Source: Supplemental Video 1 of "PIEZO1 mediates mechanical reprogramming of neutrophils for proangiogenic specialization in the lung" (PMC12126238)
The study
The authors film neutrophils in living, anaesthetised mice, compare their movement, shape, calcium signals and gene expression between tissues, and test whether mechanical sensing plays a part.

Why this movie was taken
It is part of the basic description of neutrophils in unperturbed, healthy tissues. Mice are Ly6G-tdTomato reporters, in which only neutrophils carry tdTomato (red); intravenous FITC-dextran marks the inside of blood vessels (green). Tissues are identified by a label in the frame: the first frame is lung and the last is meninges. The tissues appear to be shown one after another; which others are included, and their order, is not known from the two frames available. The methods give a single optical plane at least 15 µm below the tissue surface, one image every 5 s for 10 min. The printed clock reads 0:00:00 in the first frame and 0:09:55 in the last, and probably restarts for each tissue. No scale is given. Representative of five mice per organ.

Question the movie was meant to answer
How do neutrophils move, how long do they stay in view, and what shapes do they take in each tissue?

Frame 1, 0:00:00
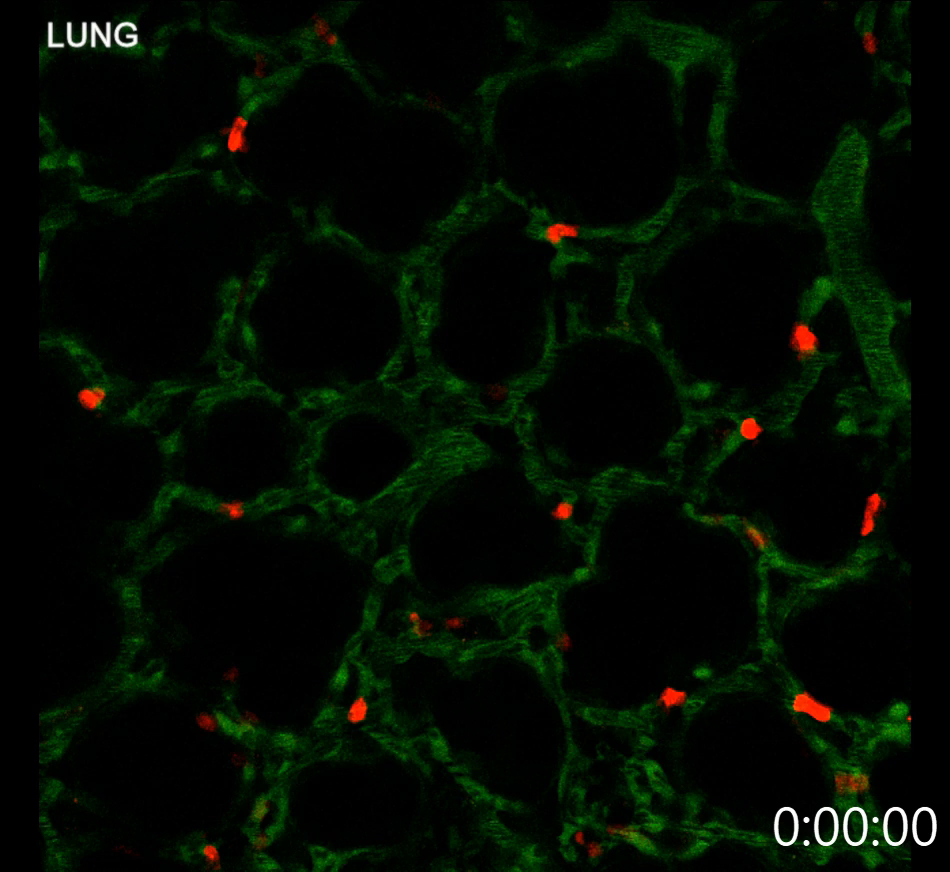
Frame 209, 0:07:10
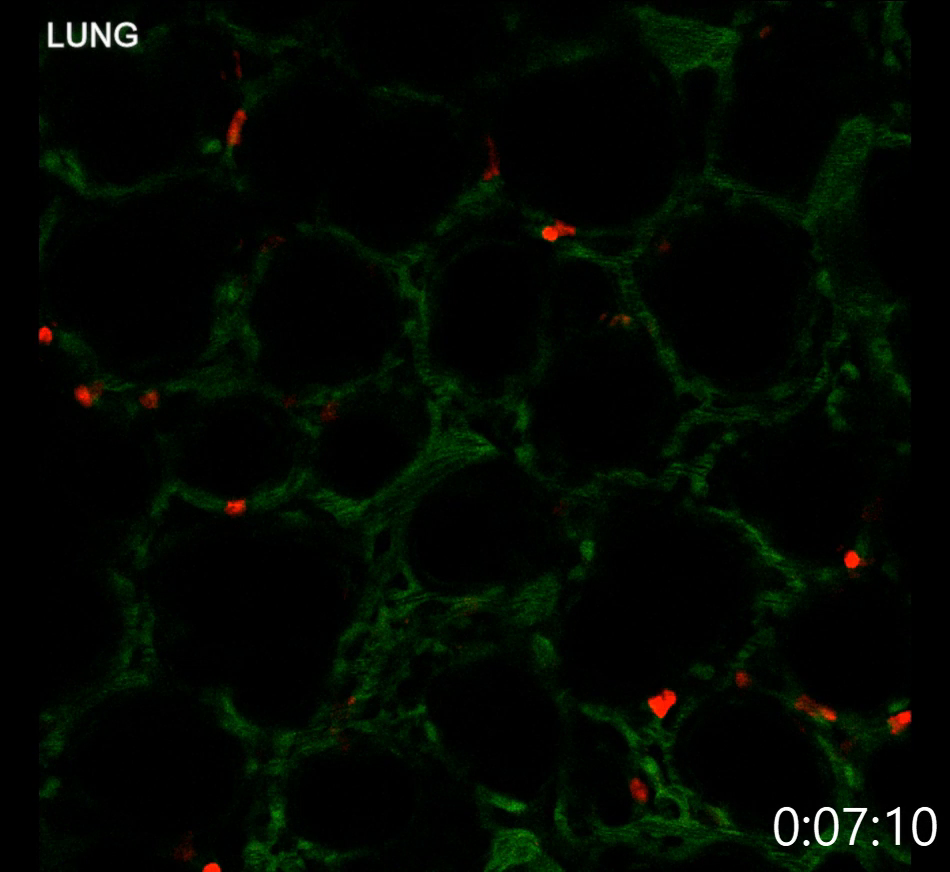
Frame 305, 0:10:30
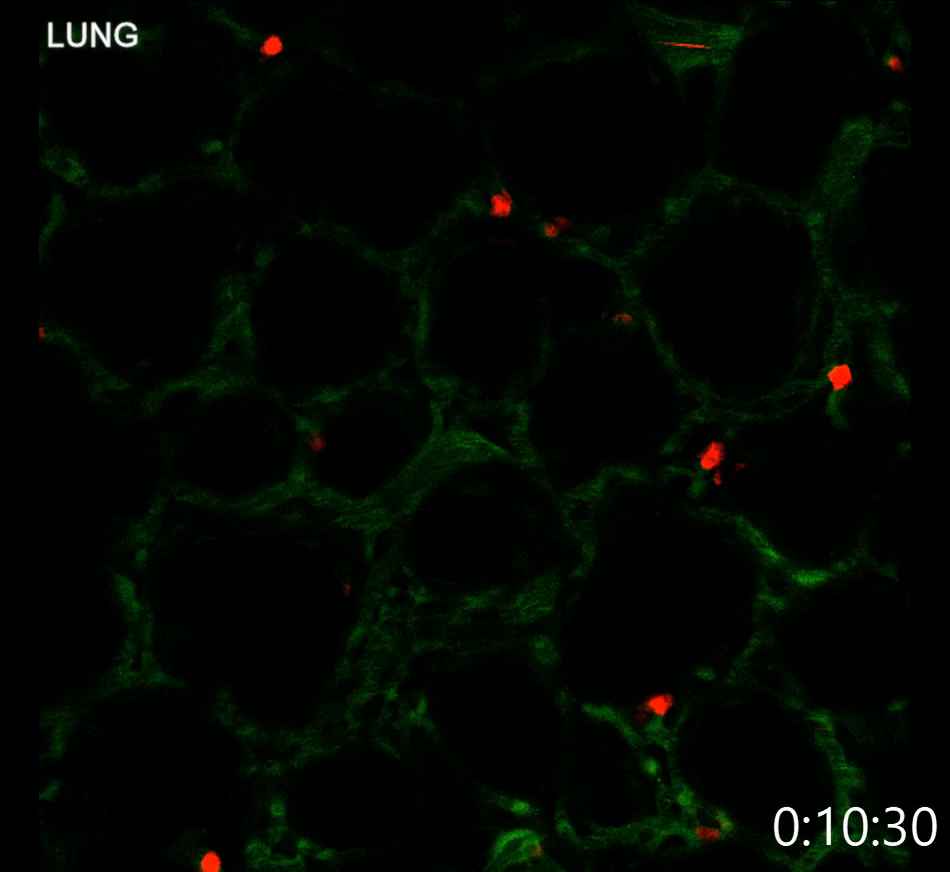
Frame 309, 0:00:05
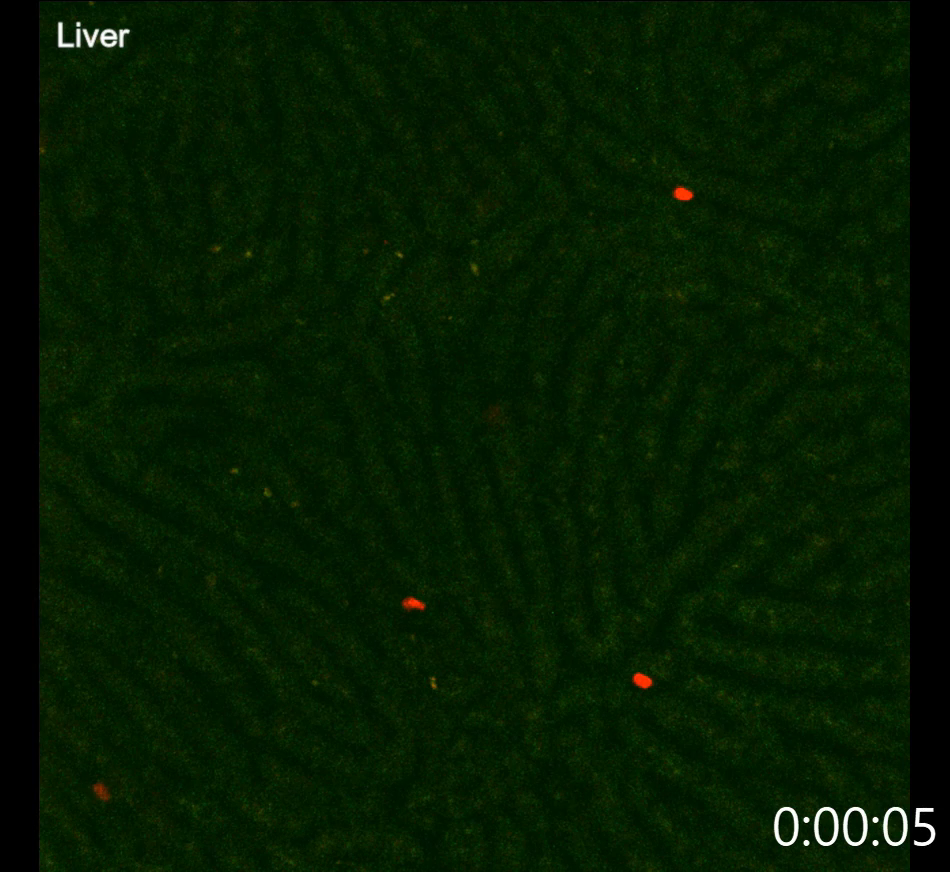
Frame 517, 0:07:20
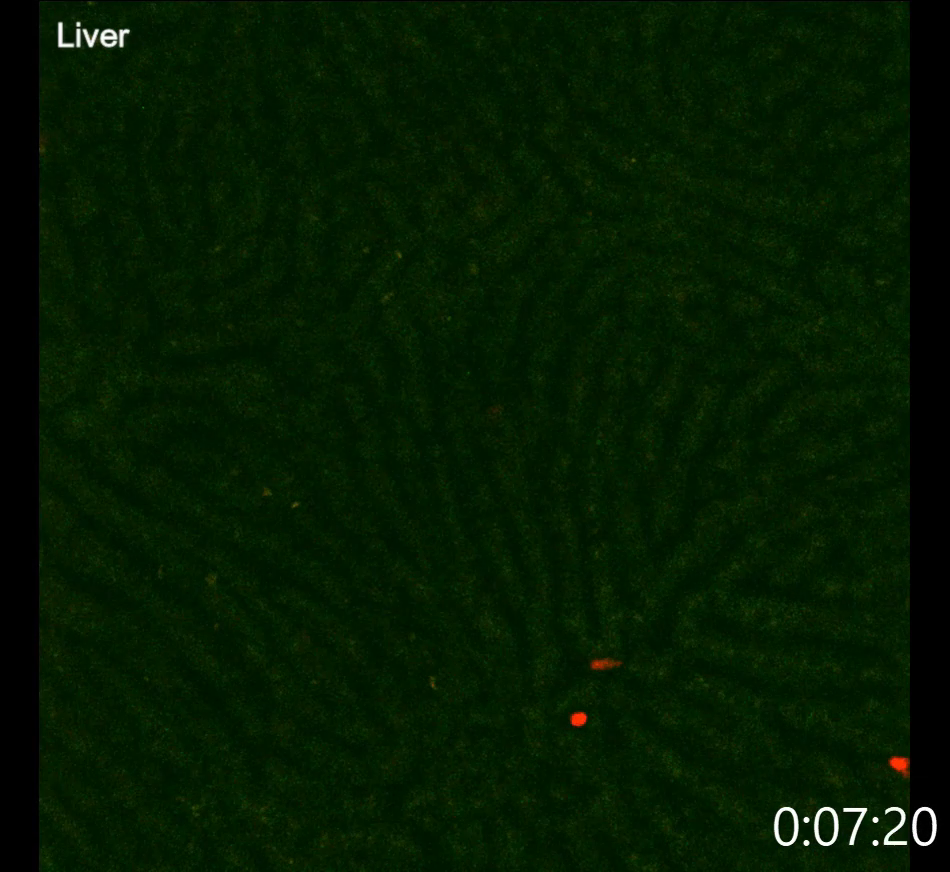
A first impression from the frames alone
Neutrophils seem to stop repeatedly at the same few septal sites, with empty intervals between visits. Seen: on the contact sheets, neutrophils occupy nearly the same spots at widely separated times. The upper-left septum is occupied at 0:00, 4:50 and 7:10 but not at 1:40 or 6:30. The left-edge site is occupied at 0:00, 1:40, 7:10 and 8:10 but is clear or nearly so at 3:20 and 4:50. The central junction is occupied at 1:40, 3:20 and 8:10 but empty at 4:50, 6:30 and 7:10. The notes treated these as separate arrivals and departures. Established: neutrophils must deform to pass many lung capillary segments. Inference: certain segments or branch points may act as reusable stopping sites, through fixed narrowing, local endothelial adhesion or a conditioned surface. This would make marginated retention a property of sites as well as of cells. One cell dipping in and out of the plane is the main alternative.

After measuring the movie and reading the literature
Some lung capillary spots are reused by neutrophils
In one ten-minute recording of a healthy mouse lung, 22 of 65 pauses by white blood cells called neutrophils fell at just nine spots, each emptying and then holding a neutrophil again to within about two micrometres, which is more than chance placement along visible vessels predicts; most pauses (43 of 65) were not repeated.

Neutrophils in the resting lung linger in capillaries narrower than themselves. The first reader proposed that the stopping places are reused. I tested this in about 103 images of one lung field. Two things cannot be settled here: whether successive visitors are different cells, as all carry one colour, and why they stop.

The sightings are correct. At each of four named places a neutrophil is present, vanishes, and a neutrophil later appears at nearly the same pixels. At the upper-left septum a cell fills a short tube at 0-31 s; the tube then carries striped flowing blood for minutes; cells fill the same stretch at 286-317 s and 423-466 s. The lower-left wall stays empty for over five minutes. The vessel pattern is unchanged when sites empty. At the central junction, the third visit is a passing cell. One further site looks focus-dependent and was removed.

Most pauses are not repeated: 43 of 65. The other 22 fall at nine sites. This still exceeds chance: 21 time-separated pairs within about 3 um among 70 pauses, against 1 to 2 expected on perfused septa and 2.3 to 5 after local shuffling.

Do these sites hold cells, or just receive more of them? The evidence is mixed. A null built from all moving-cell detections explains reuse within 8 px at its finest kernel. A fairer one, with one point per passing visit, does not (18 pairs against 5 to 7), though it does explain coarser proximity. Sites defined early received 12 of 35 later pauses but 8 of 86 later passing visits (p=0.002); a later division gave 6 of 25 against 7 of 63 (p=0.18). Reused sites were not measurably narrower, and pauses there were not longer. Adhesion is untested.

Other movies help little. Movie 2 shows an excess mainly in one cluster. In movie 4 the wild type is not significant and the Piezo1-deficient panel gives one clear refill. Spleen also exceeds its crude null, so lung specificity is not shown.

The source figures examined analyse tracks cell by cell; Fig. 3 even re-centres them, discarding position. The nearest opened account, PMC7683517, describes long pauses but not reuse; Gebb 1995 could not be read. I judge this a real, quantified new case of a known kind in one field. Fast volumes, two-colour cells and calibre measurement would decide it.

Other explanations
1. Preferred traffic alone: 0.3. For: one moving-cell null matches at 8 px, pauses not longer at reused sites. Against: visit-thinned null and two of three split tests.
2. One resident cell dipping out of the plane: 0.1. True possibility at (823,713), where vessel pattern and brightness change; removed from the strict test. Against at the four named sites: unchanged vessel pattern, blood flowing through the emptied tube, gaps to 310 s. Needs a fast z-stack; not possible here.
3. The same cell leaving and crawling back: 0.12. For: at the left edge one site empties at 417 s and its neighbour about 16 um away fills at 423 s. Both were occupied together at 336-379 s, so two cells exist. Needs two colours; not possible here.
4. Local adhesion or conditioned surface as main cause: 0.12. Untested. A review says beta2 integrin is not required for lung margination.
5. Chance, drift, splice or noise: below 0.03 for this field.
These are not exclusive.

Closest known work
Nearest opened: PMC7683517, a review describing Lien 1987 (transient contacts in lung capillaries, transit 2 s to 20 min) and tethering, crawling and arrest at rest. Same: neutrophils pause in lung capillaries. Different: no successive reuse of one site in the passages read.
PMC7145899 (opened): review attributing retention to narrow segments and citing Gebb 1995, 'Sites of leukocyte sequestration in the pulmonary microcirculation'. That primary paper was not available to me and may already report reuse.
PMC8089477 (opened): marginated lung neutrophils; stops and clusters after challenge.
PMC13419584 (opened): neutrophil calcium and confinement in inflamed lung; no reuse in passages read.
PMC3603890 (listing only): model of passage through a constriction. PMC8754422, PMC8962364 (listings only): leukocyte stalls in brain capillaries.
Left as new: the count of successive pauses at the same unperturbed lung site, with nulls, in one field.

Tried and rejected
Drift and splices: excluded. Focus: unlikely at the named sites, possible at (823,713), removed. Movie 2 was first run without registration (12 px drift) and repeated. A common site in both movie-4 panels at (437,418) was the printed clock; removed. Remaining cKO cluster mostly one cell. Reused sites narrower, brighter (p=0.94) or with longer pauses: not found. Moving-cell null with all detections: reuse not in excess at 8 px for the smallest kernel; repeated with one point per visit, which reversed this at 8 px but not at 20 px. Split test not significant at the latest cut. Cuts and radii were explored without multiple-test correction.

